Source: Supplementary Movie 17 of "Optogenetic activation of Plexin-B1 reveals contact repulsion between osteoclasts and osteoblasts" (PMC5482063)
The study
The authors build a light-controlled version of the receptor Plexin-B1, called optoPlexin, and switch it on in chosen parts of cultured mouse osteoblast-like MC3T3-E1 cells to study its effects on cell shape and movement. OptoPlexin joins the light-sensitive protein Cry2, a fluorescent protein and the intracellular part of Plexin-B1. It is expressed with CIB1-CAAX, a membrane-anchored partner that Cry2 binds in blue light.

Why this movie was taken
It tests a mutant, optoPlexin-RA, which lacks the RasGAP activity (inactivation of R-Ras) of Plexin-B1. Left: DIC, showing cell shape. Right: fluorescence of the tagged optoPlexin-RA near the coverslip (TIRF, probably the mCherry tag), in false colour from 1.0 (dark/purple, low) to 8.0 (red, high). The magenta circle, absent in the first frame, marks the spot given 440 nm light pulses, a 5 µm circle in the paper's protocol. The clock, read as min:s, runs from -02:20 to 17:40, about 10 s per frame; zero is presumably the start of illumination. The length of the scale bar is not stated for this movie.

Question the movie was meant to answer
With this mutant, what happens to the tagged protein and to the cell outline, at the lit spot and elsewhere, before and during local illumination?

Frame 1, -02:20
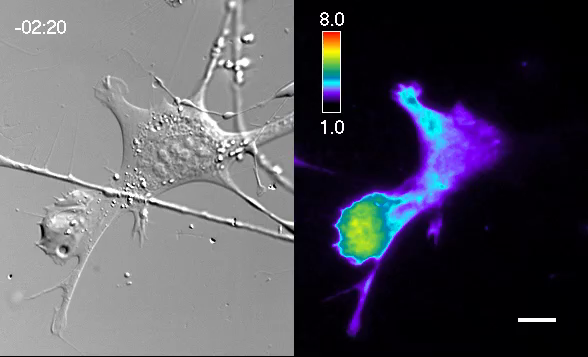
Plexin-B1 is a semaphorin receptor whose intracellular part was reported to inactivate R-Ras (later work instead found its GAP domain acts on Rap, PMC3787391); either would weaken integrin adhesion. It also binds PDZ-RhoGEF and LARG, which activate RhoA (PMC4138210) and so myosin contraction. OptoPlexin replaces the ligand with light: in blue light, Cry2 should bind CIB1-CAAX and carry the plexin tail from the cytosol to the membrane at the lit spot. The RA mutant lacks the GAP activity, so the experiment asks whether recruitment alone, with any remaining RhoA signalling, can still change the cell edge there or elsewhere.

No spot is lit yet, and this is the resting state. The osteoblast-like cell is already polarised, with a granule-rich body containing the nucleus, a narrow arm ending in a small ruffle, a thin branched tail, and a ruffled lobe that seems joined to the body by a neck. Fibre-like processes, probably from neighbours, cross it and are almost unlabelled. OptoPlexin-RA is diffuse, as expected of a mainly cytosolic protein, but uneven: highest in the lobe, moderate along the arm and neck, lowest on the far side of the body. That pattern probably reflects how much cytoplasm lies near the coverslip rather than signalling, so later changes must be judged against each region's own baseline.

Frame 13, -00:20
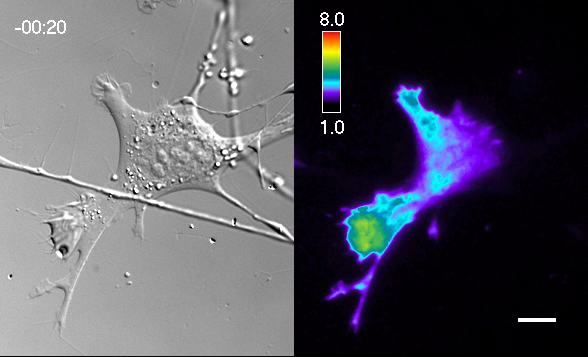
The cell is remodelling its edge before any light is given, so the unlit baseline is not static. The ruffled lobe draws in steadily, mainly from its outer and upper margins, losing about a fifth of its coverslip footprint in two minutes. It leaves thin spikes, probably retraction fibres still held by adhesions, as a weakly attached lamella would when actomyosin tension exceeds its grip. Meanwhile a side branch of the tail broadens from a thread into a small ruffling fan, probably by actin assembly, and gains optoPlexin-RA signal as cytoplasm and membrane fill it. The thin sheet at the arm tip also spreads and folds repeatedly, although the arm's footprint on the coverslip stays put.

OptoPlexin-RA does not build up in the shrinking lobe; its signal there falls slightly, so this retraction is not explained by new recruitment. Spontaneous protrusion–retraction cycling is the simplest reading, although low dark activity of the expressed plexin tail cannot be excluded. Any later withdrawal of the lobe must therefore be judged against a retraction already under way, and reshaping of the arm's ruffle against cycling that needs no light.

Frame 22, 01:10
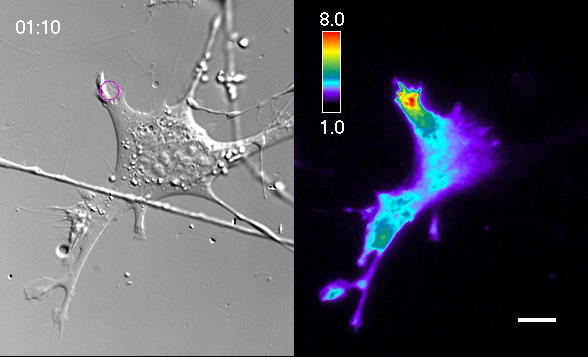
OptoPlexin-RA is now being captured at the membrane of the lit arm tip. Its signal there begins to rise within about 10–20 s of illumination and climbs to the top of the scale by 01:10, as expected if Cry2 binds CIB1-CAAX faster than it is released. A weaker rise reaches down the arm, probably through diffusion of activated or membrane-bound protein, though scattered light could contribute. The peak lies on the body side of the spot, perhaps because the outermost ruffle has lifted from the coverslip.

The arm has not withdrawn despite this recruitment. Its ruffle folds upright right at the start of illumination, before any clear rise in signal, much as ruffles folded before light, while the footprint stays extended. Meanwhile the distant lobe shrinks about 1.7 times faster than before, losing another third of its footprint in 90 s as its signal falls. The quickening begins within about 10 s of light onset, before capture is far advanced and without optoPlexin-RA building up there. Uneven spontaneous retraction is therefore the simpler reading, but a remote effect of light cannot be excluded. The tail's side branch widens and gains signal, probably as cytoplasm fills its growing fan, because it lies far from the spot.

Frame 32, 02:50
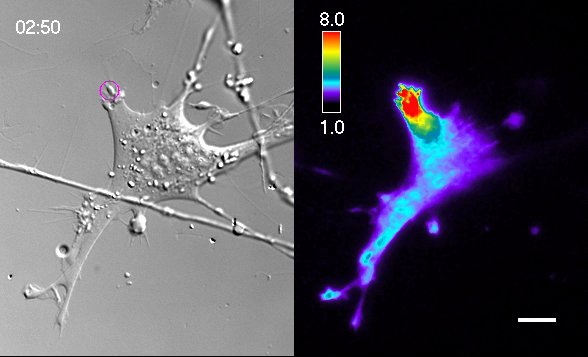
Illumination keeps trapping optoPlexin-RA at the lit arm. The region at the top of the scale enlarges steadily, and the gradient now reaches the arm's base, as expected if membrane capture outpaces release and bound protein spreads by diffusion. Yet the arm stays extended: its raised ruffle folds into a compact knob, but the footprint near the coverslip stays broad and its outer edge holds its place. Strong recruitment of the mutant has therefore not triggered clear withdrawal here.

The unlit lobe collapses into a narrow strip along the tail and loses signal, but its margin slows sharply after about 01:50. The slowing while recruitment still grows argues against a remote contractile effect that scales with captured protein. Drainage of the thinning cytoplasm explains the fading better than depletion of a shared pool, because signal under the unlit body does not fall. The tail's side fan has stopped growing and folded back, supporting spontaneous cycling. A short process beneath the body briefly spreads a small fan, then rounds into a knob fringed with spikes, probably retraction fibres. Beyond the far side of the body, a small weakly labelled foot begins to touch the coverslip, probably the first contact of another process of this cell.

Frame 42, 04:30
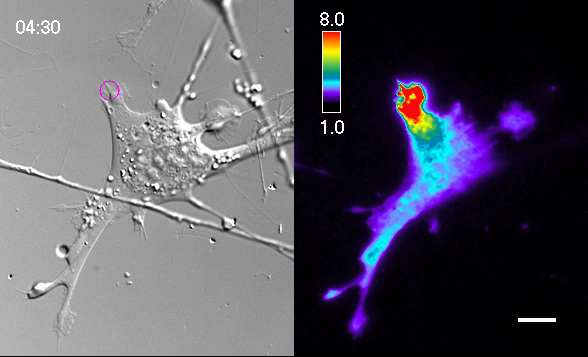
The lit arm tip is spreading again while loaded with optoPlexin-RA, so strong recruitment of the mutant does not stop protrusion. The compact knob flattens into a thin, broader ruffle, and the footprint near the coverslip widens and edges slightly outward, mostly late in the interval, probably through renewed actin assembly. Maximal signal now fills more of the tip, partly because its membrane has settled back onto the coverslip. The gradient's lower boundary in the arm has barely moved, suggesting that capture, diffusion and release are nearing balance, although the top of the scale is saturated.

Far from the light, edges continue to behave independently. A process on the far side of the body opens a ruffling fan, and the main tail tip widens, both gaining weak signal as they spread. The tail's side branch and the short process beneath the body thin and lose signal. The lobe's collapse has largely paused, its margin even refilling slightly, which argues against a steadily growing remote contractile effect.

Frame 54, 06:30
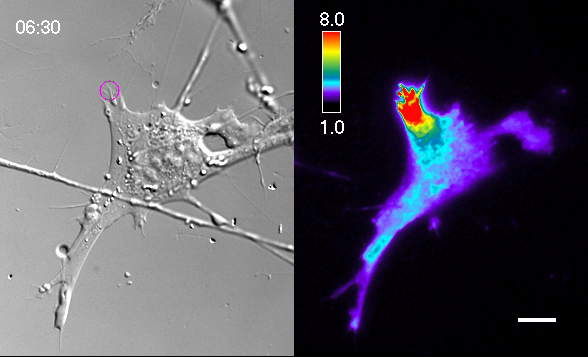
The lit arm tip now narrows without shortening, so its edge gives way locally while optoPlexin-RA stays concentrated there. The margin facing the body's upper edge draws inward, mostly from about 05:10 to 05:50, and leaves a pointed spike, probably a retraction fibre held by an adhesion. Signal dips across the outer tip as membrane thins or lifts, then partly recovers by 06:30. Residual RhoA-driven contraction could contribute, but the outermost edge still reaches the spot, and ordinary ruffle cycling explains this equally well. The gradient down the arm barely shifts, supporting a near balance of capture, spread and release.

Meanwhile the far-side fan keeps advancing outward, and a labelled neck linking it to the body becomes visible near the coverslip. Protrusive actin assembly is therefore probably not suppressed cell-wide. In contrast, the main tail tip folds up, its side branch thins, and the old lobe's margin narrows again late on, so the earlier pause was temporary.

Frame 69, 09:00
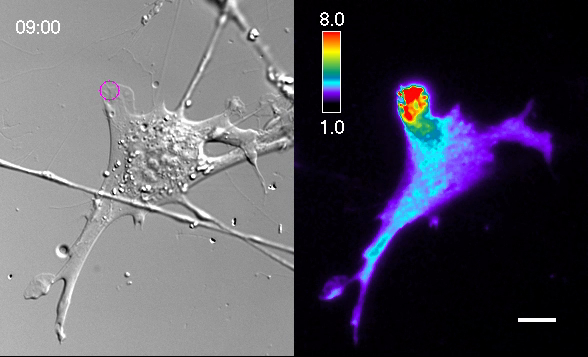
The lit arm tip re-protrudes where it had just narrowed, so concentrated optoPlexin-RA still does not prevent local edge growth. After the spike facing the body's upper edge lengthens briefly, a thin sheet advances beside it from about 07:40 and largely absorbs it by 08:40, leaving a smooth, rounded margin. This fits renewed actin assembly in a lamella and makes the earlier narrowing look like one phase of ruffle cycling rather than sustained contraction.

OptoPlexin-RA fills the new sheet, while its signal falls behind the tip and the strongest part of the gradient draws back from the arm's base by about 3 µm. The near balance proposed earlier has therefore shifted somewhat, perhaps because captured protein spreads over more membrane or the arm there thins or lifts. Signal under the unlit body hardly changes meanwhile, so fluorophore bleaching or depletion of the unbound pool alone explains this poorly.

Unlit edges also cycle: the tail's side branch reopens into a fan and gains signal, whereas the far-side fan thins and leaves spikes, probably retraction fibres. The old lobe's remnant narrows further along the tail.

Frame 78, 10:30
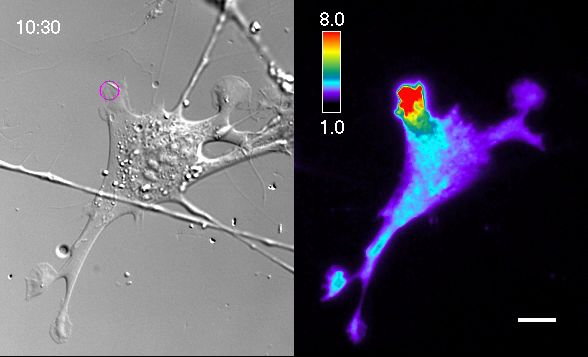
The lit arm tip narrows again without shortening, a second turn of the spread-and-narrow cycle while optoPlexin-RA stays concentrated. The sheet facing the body's upper edge notches at about 09:30 and draws in, leaving a brief spike at 10:00, but the outermost edge still reaches the spot. OptoPlexin-RA becomes more uniformly maximal in the narrower tip, probably because folding membrane packs more bound protein near the coverslip. Residual RhoA-driven contraction could aid this narrowing, but the earlier reversal favours ordinary ruffle cycling.

Unlit edges protrude vigorously. On the far side, a former spike opens from about 09:40 into a rounded fan, probably by actin assembly, while the neighbouring prong shortens slightly. The main tail tip also reopens into a small fan as its shaft thins. The tail's side branch unfolds into a broader fan whose coverslip footprint grows, mostly from 09:30 to 10:00, and its optoPlexin-RA signal rises with it. Closer coverslip contact as the sheet settles explains this better than light-driven capture so far from the spot. Protrusion is therefore not suppressed cell-wide.

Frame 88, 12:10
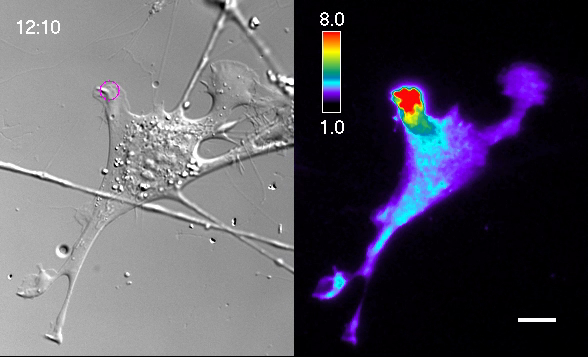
The lit arm tip reshapes sideways rather than withdrawing, with optoPlexin-RA still saturating the scale there. The spike facing the body's upper edge is absorbed by 10:50. The opposite flank then bulges near the tip's base and draws in again from about 11:40, leaving small signal-bearing remnants, probably adhesion-held membrane. By 12:10 the end splays away from the body as a ruffled knob, its outermost edge only slightly lower. This switching of sides fits ruffle cycling better than sustained contraction, though weak RhoA-driven tension could help narrow the shaft. The gradient down the arm changes little, suggesting that capture and loss are again close to balance.

The far-side fan keeps widening outward, while its neighbouring prong thins and vanishes from the coverslip signal, as if the fan is winning shared membrane and actin. The main tail tip collapses by 10:50, then reopens by 12:10. The tail's side fan folds and re-extends, and the old lobe's remnant puts out a small sheet late on, so its shrinkage is not irreversible.

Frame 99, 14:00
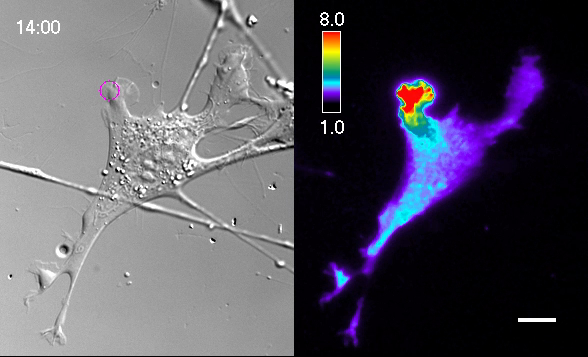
The lit arm tip swings its protrusion back toward the body's upper edge, so it keeps extending new membrane while loaded with optoPlexin-RA. The ruffle that had splayed away from the body settles, and a thin rounded sheet spreads on the opposite side. By 14:00 it overhangs a narrowed neck, and the outermost edge reaches slightly farther. This is probably another round of actin-driven lamella growth. Weak tension could be narrowing the neck, but there is no net withdrawal. OptoPlexin-RA enters the sheet yet is patchy and partly below the top of the scale, probably because the new membrane is thin, dilutes the bound protein or lifts from the coverslip.

Unlit edges now mostly fold back. From about 13:00 the far-side fan narrows into a ruffled, spiky strip, while its end stays extended. The tail's side fan collapses, leaving probable retraction fibres. The main tail tip first widens, then splits into spikes by 14:00. Their similar timing could hint at remote tension, but these edges cycled independently before.

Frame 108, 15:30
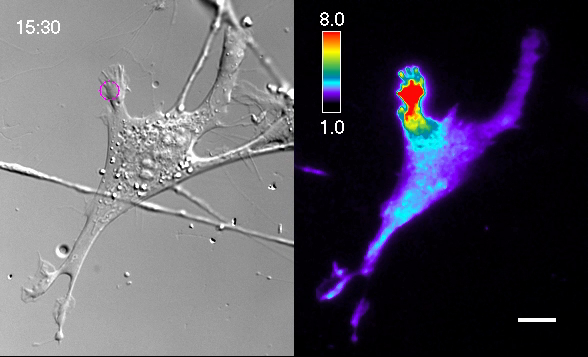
The lit arm tip turns its protrusion from sideways to outward, lengthening past the spot while optoPlexin-RA stays saturating there. The sheet overhanging the body's upper edge folds back by 14:40, leaving a brief spike that is gone by 15:00. The distal edge then advances, mostly from 15:00, and ends in finger-like ribs, probably actin bundles within a ruffling lamella. OptoPlexin-RA is lower in these ribs, likely because they are thin or partly lifted, while the strongest signal extends back through the narrowed neck, probably as bound protein spreads or membrane there packs closer to the coverslip. Weak tension could aid the narrowing, but net outward growth argues against retraction.

The far-side process also lengthens, its ruffled strip smoothing into a narrow extension at weak signal. The tail's side fan reopens, whereas the main tail tip collapses to a knob and then forms a small ruffle along its shaft. This renewed protrusion weakens the earlier hint of remote tension.

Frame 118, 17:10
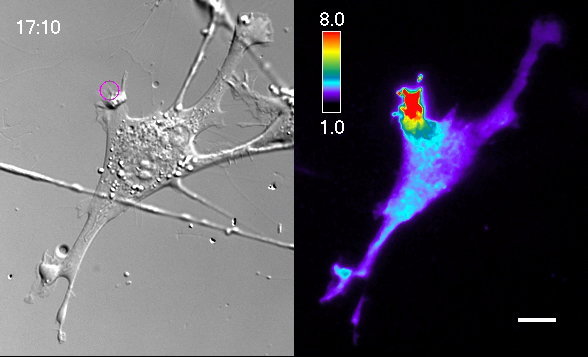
The lit arm tip gives up the outward growth it had just made, the clearest shortening since illumination began. Its finger-like ribs lose coverslip contact between about 15:50 and 16:20, leaving small signal-bearing remnants that probably mark adhesion-held membrane. The footprint edge draws back by roughly one spot diameter, then stays near the spot while the ruffle folds into a compact knob. By 17:10 thin spikes stand out, one with an optoPlexin-RA-bearing tip. Residual RhoA-driven contraction could contribute, but a collapsing ruffle explains this equally well, because the arm only returns to about its pre-light reach. OptoPlexin-RA stays saturating in the now blockier tip, and its strongest zone shifts bodyward into the neck, probably as the folding membrane and its bound protein pack together behind the spot.

The unlit far-side process meanwhile thins along its shaft and opens a broad terminal fan, so protrusion continues there. The tail's side fan folds into a thick knob with locally higher signal, probably from piled-up membrane and cytoplasm, and the main tail tip thins.

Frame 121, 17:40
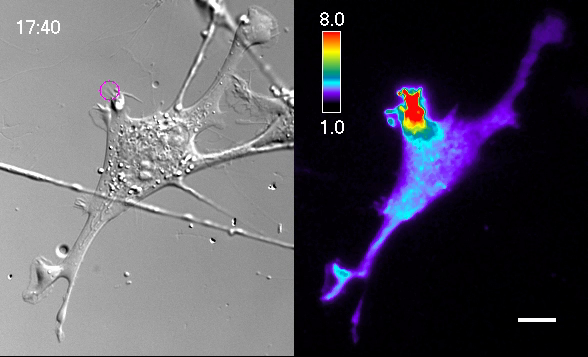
The lit arm tip holds its reach and starts a new small protrusion, so the shortening just before does not grow into sustained withdrawal. On the flank facing away from the body, a small fan carrying optoPlexin-RA spreads by 17:30, then partly loses coverslip contact, leaving a finger and a separate patch by 17:40. The long distal spike loses its coverslip signal over the same period and ends bent toward the body's upper edge, as if its anchorage had let go. OptoPlexin-RA stays saturating in the tip's core but dips at the distal margin, probably as membrane thins or lifts.

The unlit tail's side branch spreads a thin fan around its thick knob, and the far-side fan rounds out.

Over the whole movie, light concentrates the mutant strongly at the arm, yet the edge there keeps cycling and ends close to its pre-light reach, with no net collapse. By contrast, in the same paper's Movie 11, apparently GAP-active optoPlexin lit in the same way, the lit protrusion has withdrawn completely off its spot by about 05:30. That fits a need for GAP activity in retraction, though single cells cannot prove it; the old lobe's loss began before light.

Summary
In blue light, Cry2 should bind membrane-anchored CIB1-CAAX and carry the plexin tail from the cytosol to the membrane; the RA mutant then lacks RasGAP activity but may still engage RhoA signalling. Before light (-02:20 to -00:20), optoPlexin-RA was diffuse and highest in a ruffled lobe, which was already retracting, while the arm's ruffle was already folding and spreading. After illumination began, the mutant rose at the lit arm tip within about 10–20 s and reached the top of the scale by 01:10. A graded signal extended toward the arm's base by 02:50, held until about 07:30, then drew back by about 3 µm by 09:00, probably reflecting capture, diffusion, release and changing coverslip contact. The loaded tip kept cycling: it narrowed by 06:30, spread by 09:00, narrowed by 10:30, spread sideways by 14:00, lengthened by 15:30, shortened to about its pre-light reach by 17:10 and put out a small flank fan by 17:30. Elsewhere, the lobe collapsed into a strip along the tail, fastest in the first 90 s or so of light, tail fans opened and folded, and a far-side process grew long by 17:40.

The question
Largely answered for this cell. Before light, the protein was diffuse and the outline was already changing, mainly through lobe retraction. During light, optoPlexin-RA concentrated strongly at and just behind the lit spot (01:10, 02:50) and stayed there to 17:40, while the tip reshaped repeatedly without sustained withdrawal (09:00, 14:00, 17:40). Unlit edges showed no comparable accumulation; some retracted while others, notably the far-side process, extended. The paper's other movies give a comparison. In Movie 11, apparently GAP-active optoPlexin, a protrusion lit in the same way left its spot entirely by about 05:30; in Movie 12, of active optoPlexin, the first lit protrusion narrowed and withdrew only by about 11:20. This mutant cell held its ground longer than either. That supports a need for GAP activity, but each movie is one cell, the starting shapes differ, the scale is saturated, and the lobe retraction here began before light.

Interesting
First, the lit tip alternates spreading and narrowing over a few minutes. Its ruffle also cycled before light, as did unlit edges, so ordinary ruffle cycling is likely, perhaps modified by residual RhoA signalling. Confidence is high in the alternation, moderate in its cause. Kymographs before and during light, with a Cry2-only control and ROCK inhibition, would test this.

Second, optoPlexin-RA extends well behind the spot and peaks toward the body. Bound protein may diffuse at the membrane, though scattered light or an outer margin lifted from the coverslip could contribute. Confidence is moderate. Photobleaching recovery, a membrane marker and varied spot sizes would test this.

Third, the old lobe's retraction quickens about 1.7-fold around light onset, and a far-side process later lengthens. The cell may be redistributing membrane and actin, or changing polarity; a remote effect of light is possible, but the quickening starts almost at once, involves no accumulation in the lobe, and fades after about 01:50 while recruitment still grows. Confidence is high in both changes, low in any link to light. Unlit cells, moved spots and Rac or RhoA biosensors would help.

